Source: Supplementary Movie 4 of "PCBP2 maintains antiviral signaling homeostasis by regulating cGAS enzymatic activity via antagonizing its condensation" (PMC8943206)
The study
CGAS is a sensor of DNA in the cytosol that makes the messenger cGAMP and so starts antiviral signalling. Earlier work showed that cGAS forms liquid-like droplets with DNA. The authors study PCBP2, a nucleic acid-binding protein that binds cGAS, in cells and with purified proteins.

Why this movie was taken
It is one of three matching test-tube films, with mCherry alone, full-length mCherry-PCBP2 (this one) or mCherry-PCBP2 lacking its KH3 domain. There are no cells: 5 µM GFP-cGAS, 2 µM mCherry-PCBP2 (both made in E. coli) and 2.5 µM HSV120, an unlabelled 120-base-pair DNA, are mixed at room temperature in a glass-bottom dish. Confocal panels: top left mCherry-PCBP2 (red), top right GFP-cGAS (green), bottom left merge (overlap yellow), bottom right empty. Recording began immediately after mixing, about every 5 s for about 5 min; printed clock in min:s. Scale bar 10 µm.

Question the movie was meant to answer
How are PCBP2 and cGAS distributed relative to each other after mixing with DNA, and does this change over time?

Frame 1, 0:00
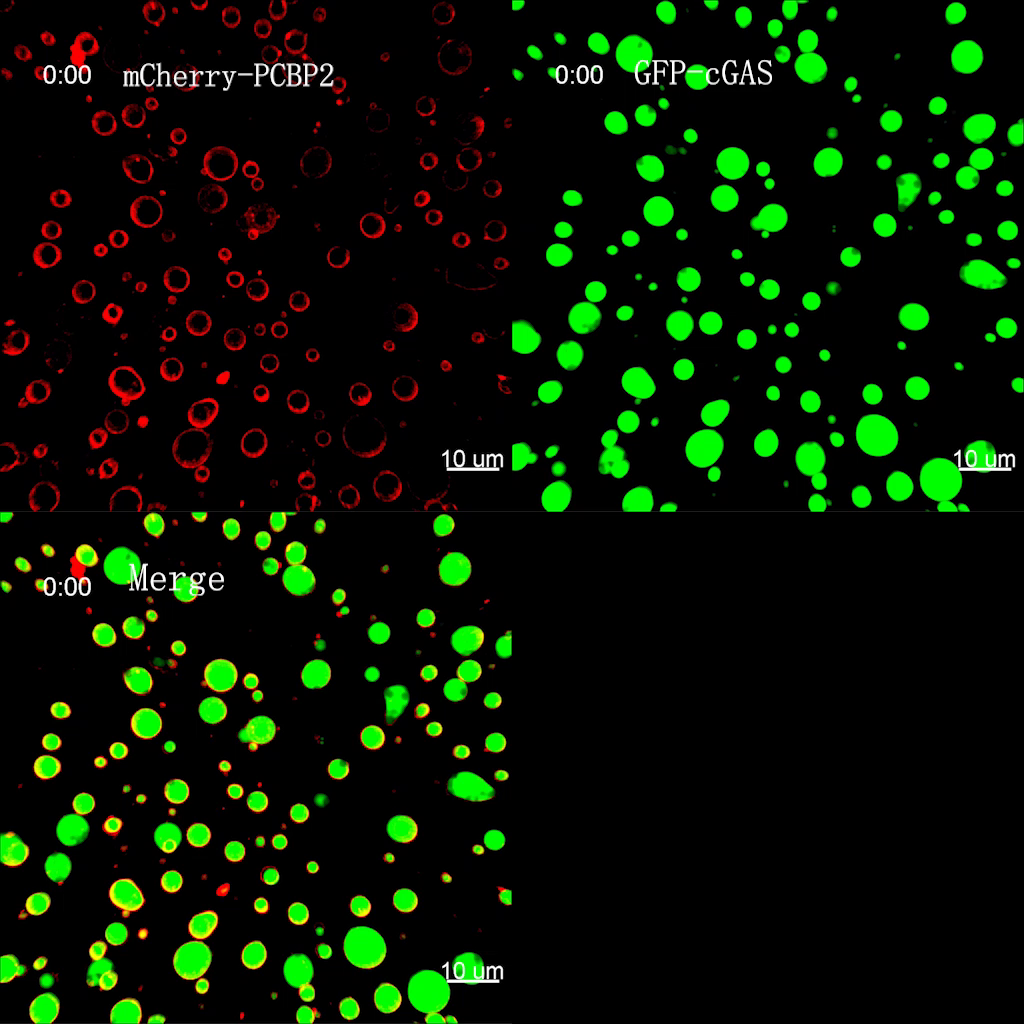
CGAS and DNA condense together because each cGAS can grip more than one stretch of DNA and each 120-base-pair duplex can hold several cGAS molecules. In earlier work, this networking produced liquid-like droplets that concentrate the enzyme with its activator. PCBP2 binds nucleic acid through its KH domains and also binds cGAS, so it could mix into this network, coat it or loosen it. With no cells here, any arrangement must arise from the purified components.

Condensation is already well under way at clock 0:00, so the first assembly happened during mixing, before recording. GFP-cGAS fills compact bodies up to about 8 µm across, mostly round as surface tension would make them; oval or paired ones may be recent or incomplete fusions. The cGAS signal looks saturated, so its internal concentration cannot be judged.

PCBP2 is concentrated at the edges of many droplets, forming rings around PCBP2-poor cores. The coat is uneven: some rings are patchy, some droplets carry almost no PCBP2, and a few PCBP2 clumps lack cGAS. Rings could mean that PCBP2 binds at the surface and is still working inward, or that it stably prefers the interface. Whether the cores fill over the coming minutes should help separate these.

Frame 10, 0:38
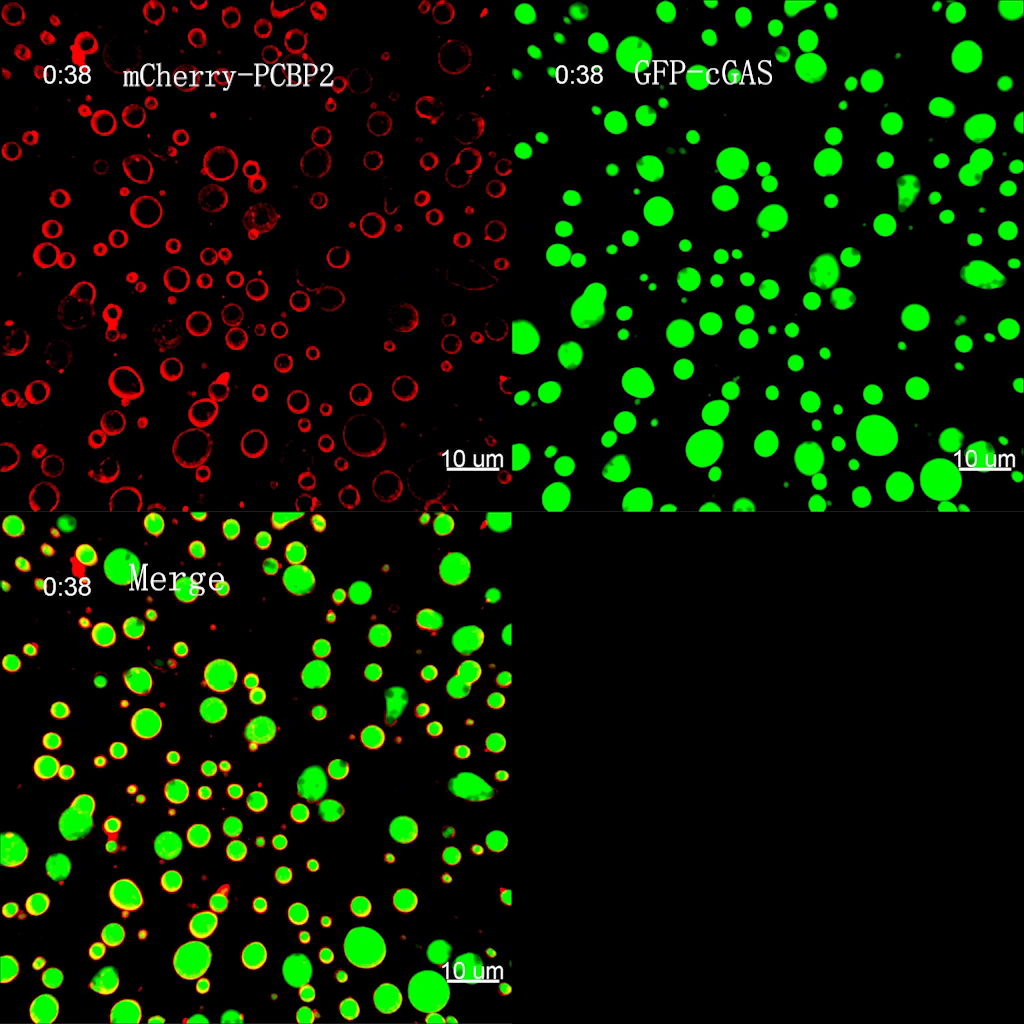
PCBP2 keeps its place at the surface of the cGAS-DNA droplets: over 38 s the rings persist and most cores stay PCBP2-poor, which weakens the idea of rapid inward mixing, though slow entry remains possible. The edges of settled droplets even gain about 13% in PCBP2 signal, so coats may still be loading. The field gains many droplets, some large ones within seconds and many small ones already ringed. Growth from nothing could hardly be that fast, so they probably formed and acquired their coats in solution, then settled onto the glass.

Coalescence is uneven. One small ringed droplet overlapping a larger one loses its separate outline within about 20 s, leaving scattered PCBP2 patches there, probably a merger that broke up its coat. Yet another pair touches early and still has a distinct neck about 30 s later, and oval droplets have not rounded up. Viscous interiors, sticking to the glass or a PCBP2 coat resisting fusion could each explain this; the oval shapes therefore need not be recent fusions.

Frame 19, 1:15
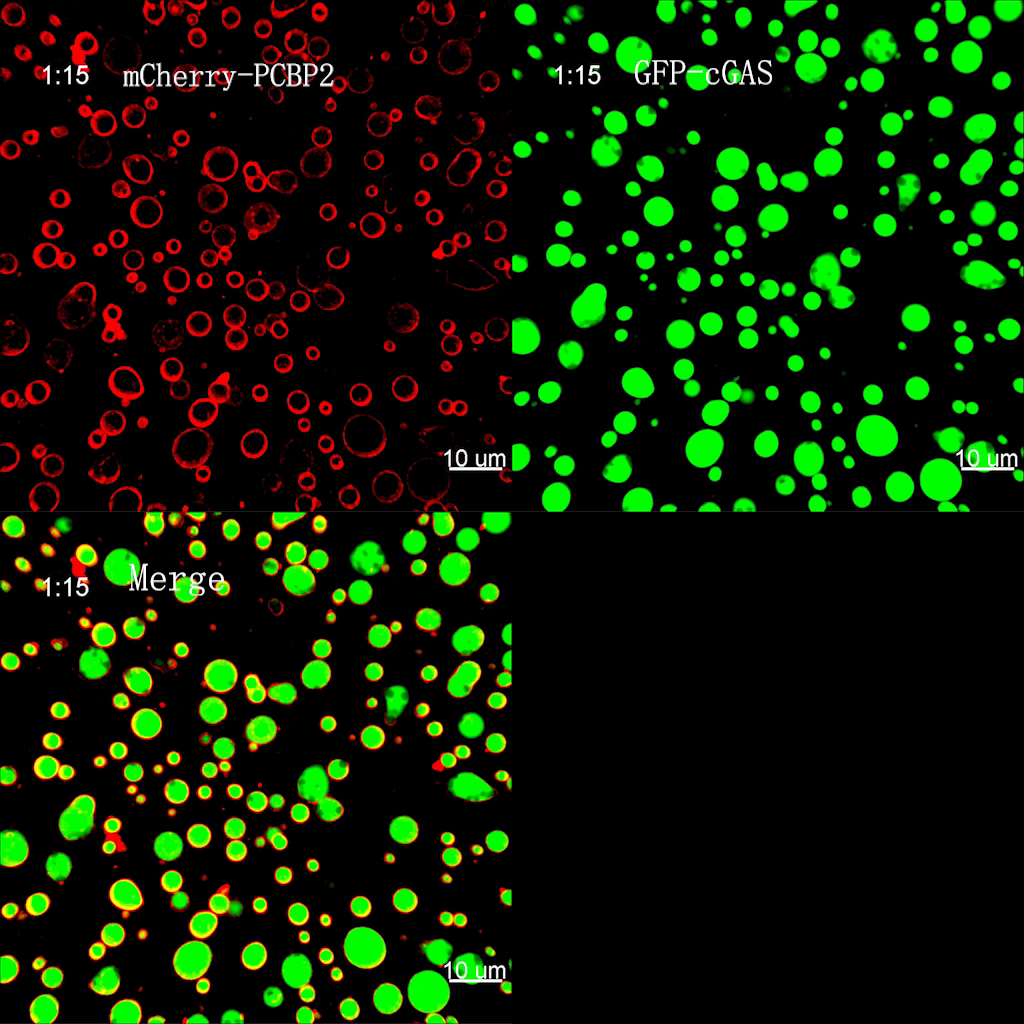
PCBP2 remains an interfacial coat on the cGAS-DNA droplets: after 1:15 the established rings have not closed inward, which further favours a stable surface preference over slow entry. Nearly all settled droplets gain PCBP2 at their edges, by about 12% since 0:38, while their cores stay empty of it. Coats are therefore probably still loading from solution, although a drift in detection could contribute. Settled droplets keep nearly the same size while more appear between them, supporting arrival from solution rather than growth in place. Several newcomers, including two large ones, carry only faint PCBP2, perhaps because coating varied during mixing or their edges lie out of focus.

The coat slows fusion at most. One necked pair relaxes into a smoother, elongated body, and PCBP2 now outlines both together instead of separating them. The merging liquid evidently keeps PCBP2 on the outside, although other necked pairs have barely rounded.

Some large droplets contain cGAS-poor pockets that PCBP2 does not obviously fill, probably trapped dilute solution. Meanwhile, cGAS-free PCBP2 clumps beside droplets become more prominent, probably separate aggregates settling or sticking there.

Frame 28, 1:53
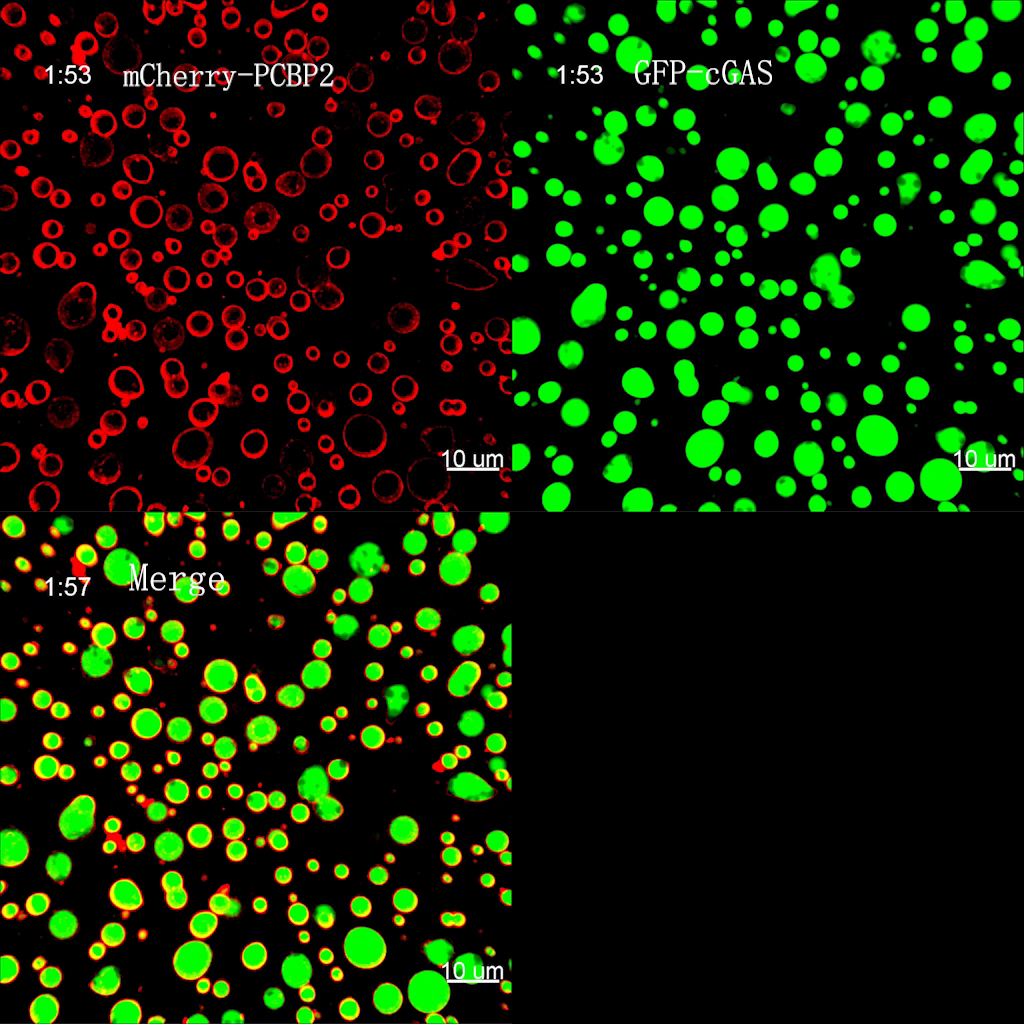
The PCBP2-coated cGAS-DNA droplets still behave as slow liquids, with surface tension gradually overcoming their coats. A pear-shaped droplet rounds up (length-to-width ratio from about 1.4 to 1.2), and its PCBP2 redistributes into a more even outline. The elongated fused body smooths further at its waist. Relaxation over tens of seconds suggests viscous interiors. Elsewhere, two ringed droplets come into contact early and remain necked about 30 s later, so contact alone does not guarantee quick fusion.

The coat can also outlast the liquid beneath it. One pocketed droplet loses most of the cGAS from its tapered tail, yet PCBP2 still traces the tail as a thin loop. The coat there probably coheres as a film.

PCBP2 still has not filled the cores of established droplets, nearly two minutes after recording began, although their edges brighten by another 12% or so. One possible reason is that cGAS occupies most DNA in the dense interior, leaving accessible PCBP2-binding sites mainly at the boundary; this movie cannot test that. Speckled PCBP2 across some droplets need not mean entry, since an optical section grazing the coat would look similar.

Droplets continue to appear in the gaps, many already ringed, so supply from solution has not run out.

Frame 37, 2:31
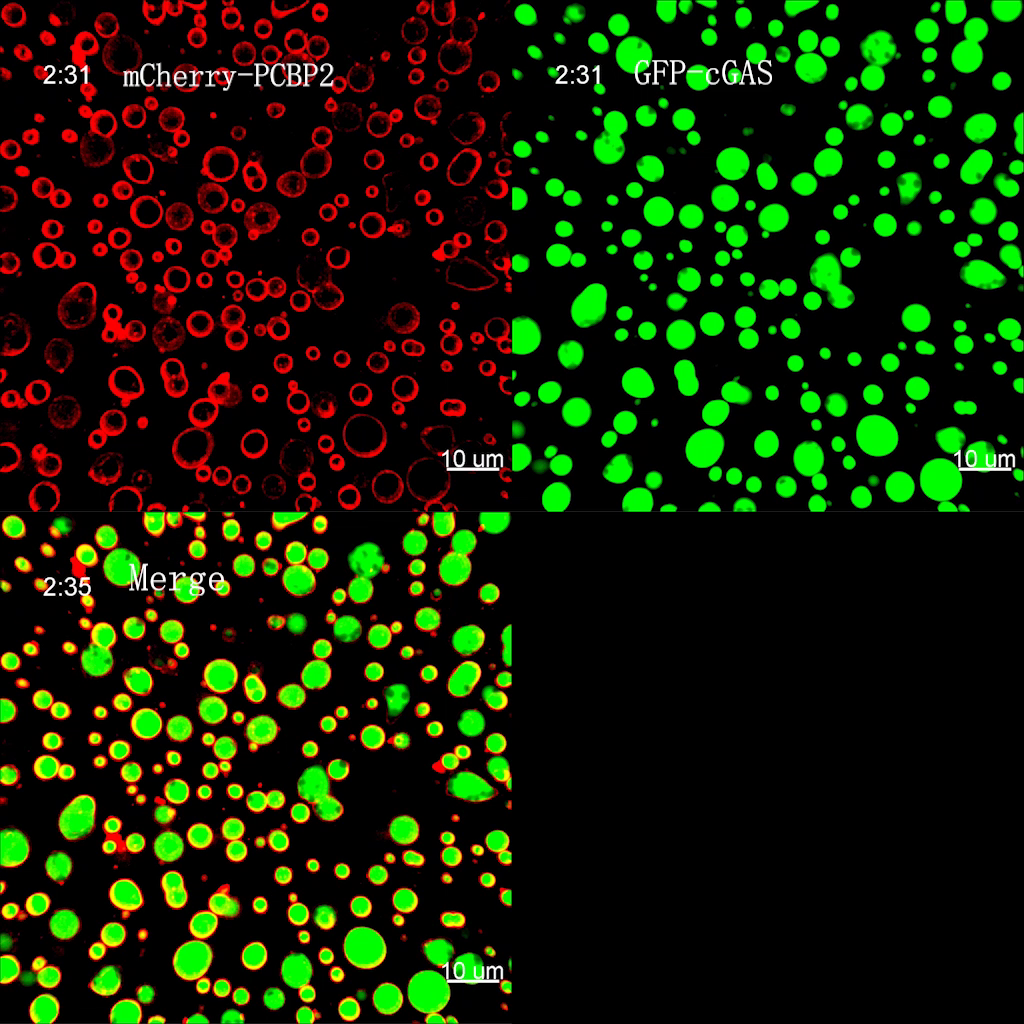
PCBP2 stays at the surface of the cGAS-DNA droplets while the population keeps growing by delivery from solution, and this interval gives the most direct evidence for that. In one gap, a small droplet appears with its PCBP2 ring displaced from its cGAS core, then the two align within seconds and it stays put as an ordinary ringed droplet. The brief offset probably reflects a drifting droplet imaged at slightly different moments in each channel, rather than a shell detaching, so it was apparently coated before it settled. Several other small ringed droplets also arrive, one already as a joined pair.

Settled droplets change little. Their cores remain PCBP2-poor, and necked pairs and elongated bodies largely keep their shapes over about 38 s. The earlier rounding therefore does not extend to every droplet: slow flow, adhesion to glass or the coat could be holding these shapes. cGAS-poor pockets also persist, consistent with slow internal rearrangement.

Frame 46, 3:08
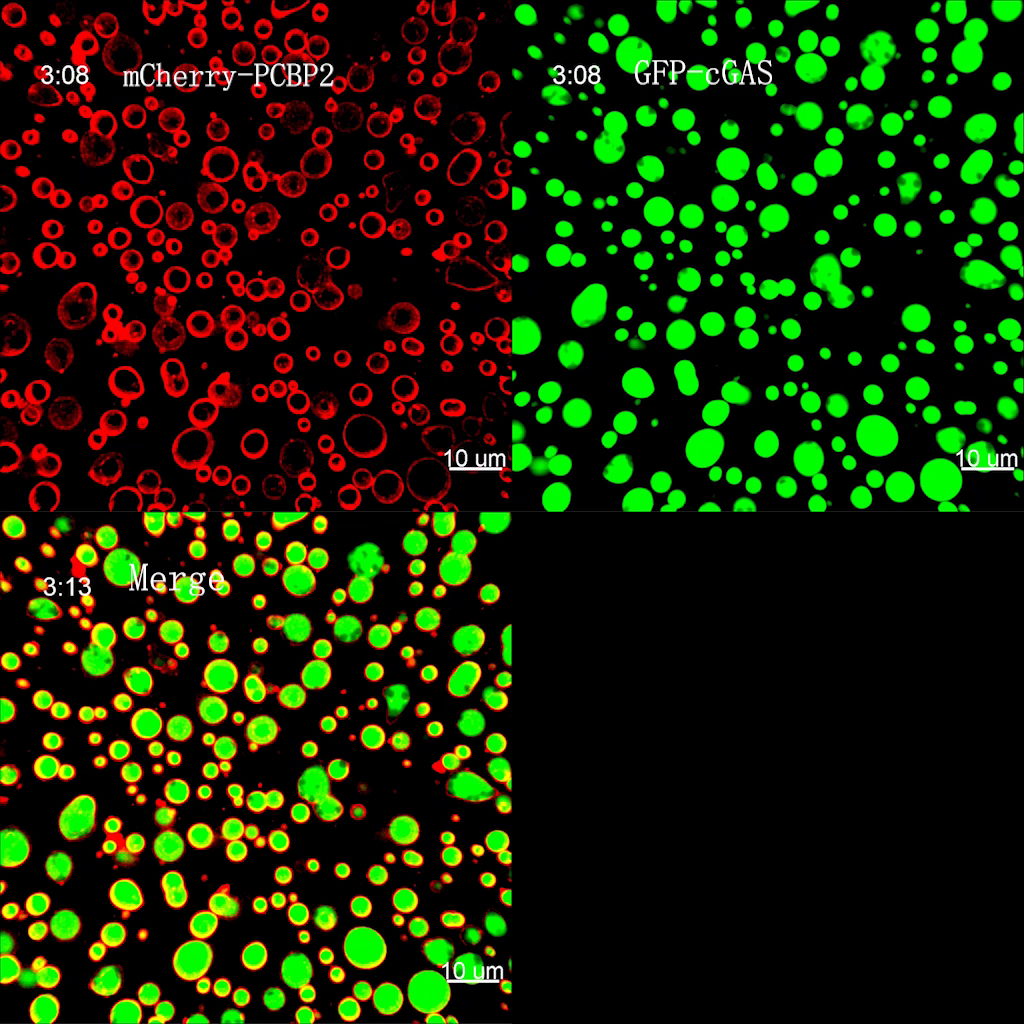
The PCBP2-coated cGAS-DNA droplets have reached a slowly changing arrangement, and most of the visible change now comes from droplets still settling out of solution. Past three minutes, PCBP2 still outlines cores that it has not filled, so a lasting interfacial preference becomes more convincing, although very slow entry is not excluded. Settled outlines keep brightening, by about 9% since 2:31, so the coats have not clearly finished loading.

One arrival appears first as a blurred cGAS body, shows its PCBP2 ring briefly offset from its core, then settles as an ordinary ringed droplet. This repeats the earlier offset and again suggests a drifting droplet that was already coated. Another droplet expands to full size within about 8 s, probably by dropping into the focal plane, and carries only faint PCBP2.

Settled necked pairs and elongated bodies barely relax, and cGAS-poor pockets persist. Beside one pocketed droplet, the PCBP2 loop still encloses little cGAS, where the droplet's tail held cGAS in the first minute. It is therefore more likely a coat left behind as cGAS withdrew than a separate film; it hints that the coat can hold together without liquid beneath it, but one section cannot establish that.

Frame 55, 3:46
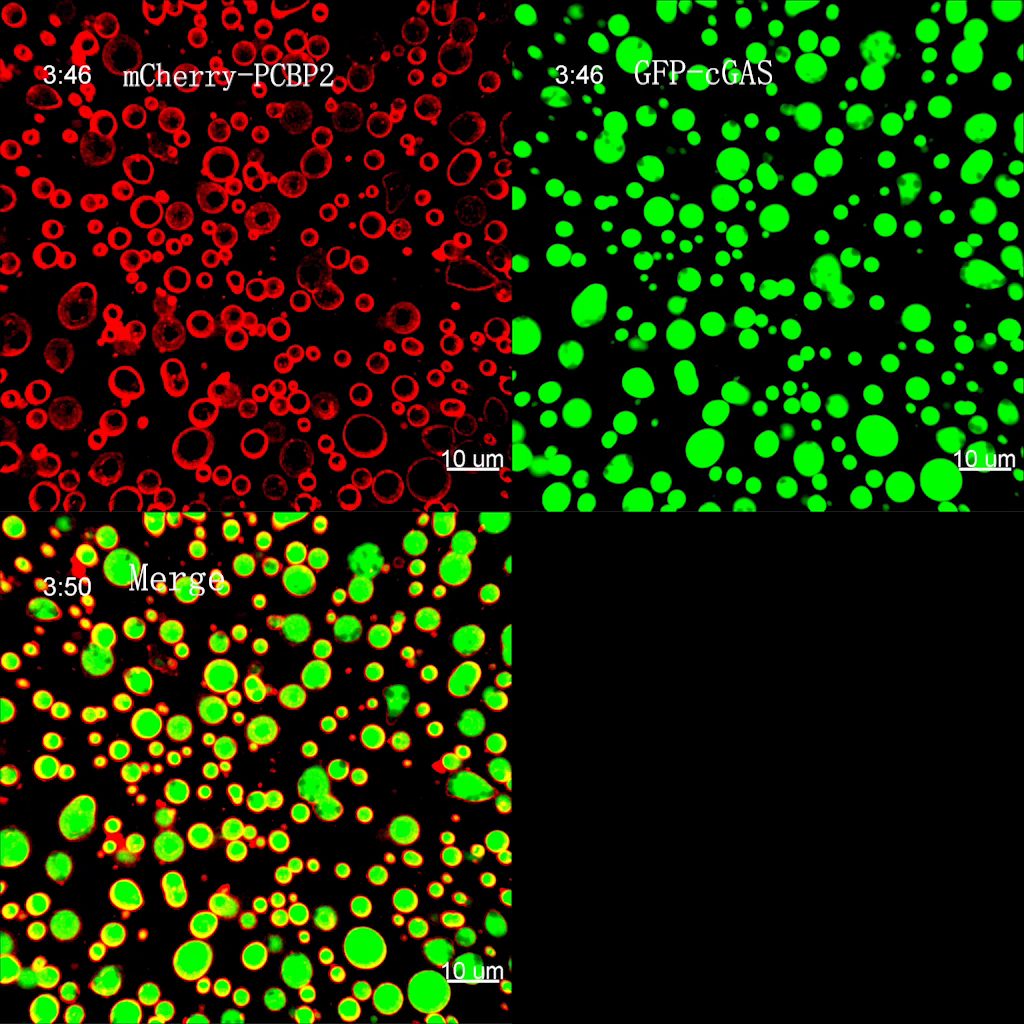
The PCBP2-coated cGAS-DNA droplets have changed little since 3:08. Almost every settled droplet keeps its place, its size and, in the larger ones, its PCBP2-poor core. Their PCBP2 edges brighten by only about 5%, so loading appears to be slowing. PCBP2 has therefore stayed mainly at the interface for nearly four minutes, as expected if the arrangement is stable or evolves only very slowly.

Solution still supplies small droplets. Some appear in the remaining gaps and beside settled neighbours, most already ringed, and several newly touching ones remain separate. One small droplet first shows a PCBP2 ring around faint cGAS in open space, then shifts by about a micrometre and sharpens within about 8 s into an ordinary ringed droplet. Another, bright in both proteins, moves and fades to a faint PCBP2 ring with no visible cGAS, probably as it lifts out of focus. Both suggest that coats exist before droplets are fixed to the glass, and that touching down is not always final.

Necked and elongated bodies nearly hold their shapes and cGAS-poor pockets persist, so any rounding is now very slow. The faint PCBP2 loop beside the pocketed droplet also persists, making it a lasting structure rather than a passing droplet.

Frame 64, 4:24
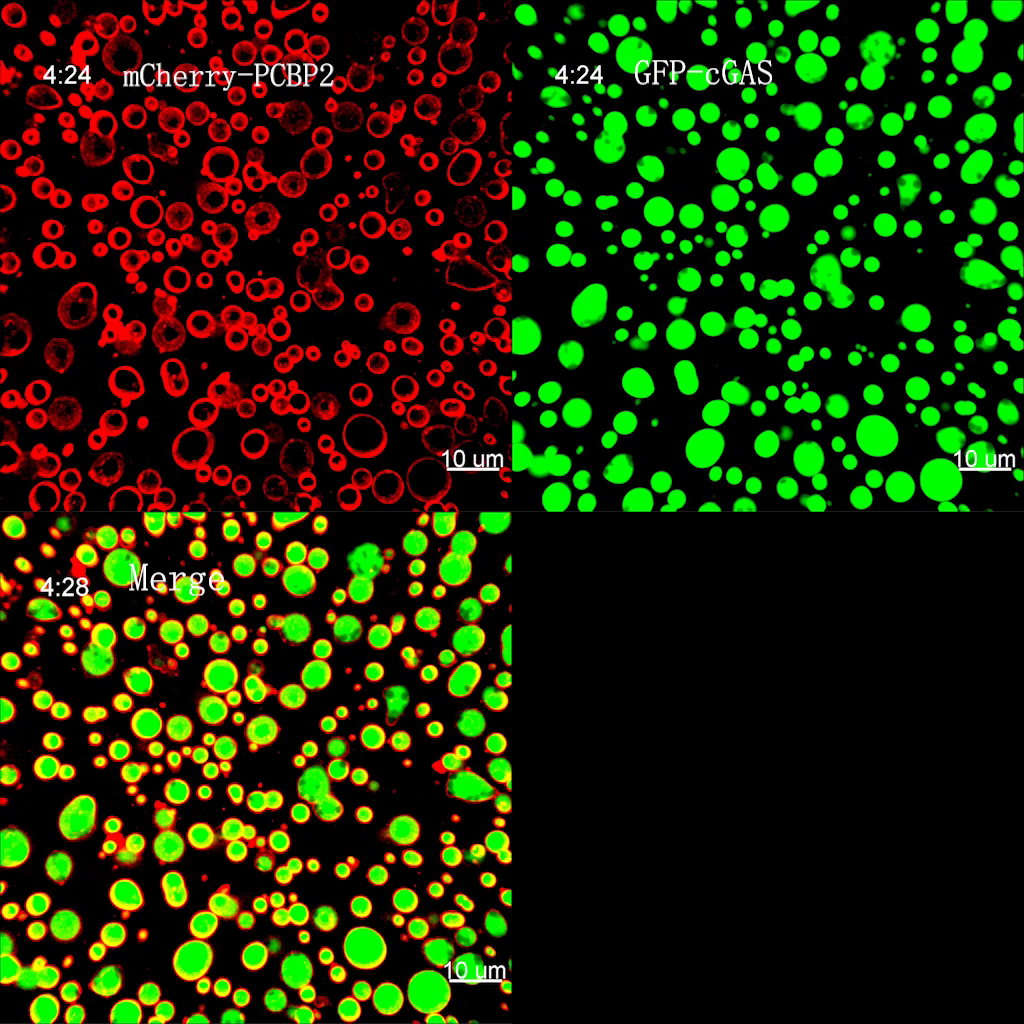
The cGAS-DNA droplets keep PCBP2 at their surfaces with almost no visible rearrangement: through 4:24 the established rings nearly hold their width, brighten by only about 3%, and the cores of larger droplets stay PCBP2-poor. This does not mean that the molecules are immobile. PCBP2 could be exchanging between coat and solution while the overall pattern stays the same, and only a bleaching-recovery experiment could tell a dynamic coat from a rigid one.

Delivery from solution is now slow but continues. In a central gap, a faint, blurred cGAS body appears late in the interval and grows more distinct within seconds beside another newcomer, probably as droplets sink toward the focal plane. Elsewhere, a PCBP2-rich body carrying only a spot of cGAS appears around 4:03 and wanders a few micrometres. A similar body then lies against a settled droplet, probably the same one, so PCBP2-rich particles can join droplets from solution.

Large necked bodies still do not round up, and cGAS-poor pockets persist. Neighbouring ringed droplets mostly remain separate despite crowding, consistent with viscous interiors, adhesion to glass or resistance from the PCBP2 coat. One small touching pair is an exception: by 4:24 its cGAS is continuous inside one shared PCBP2 outline.

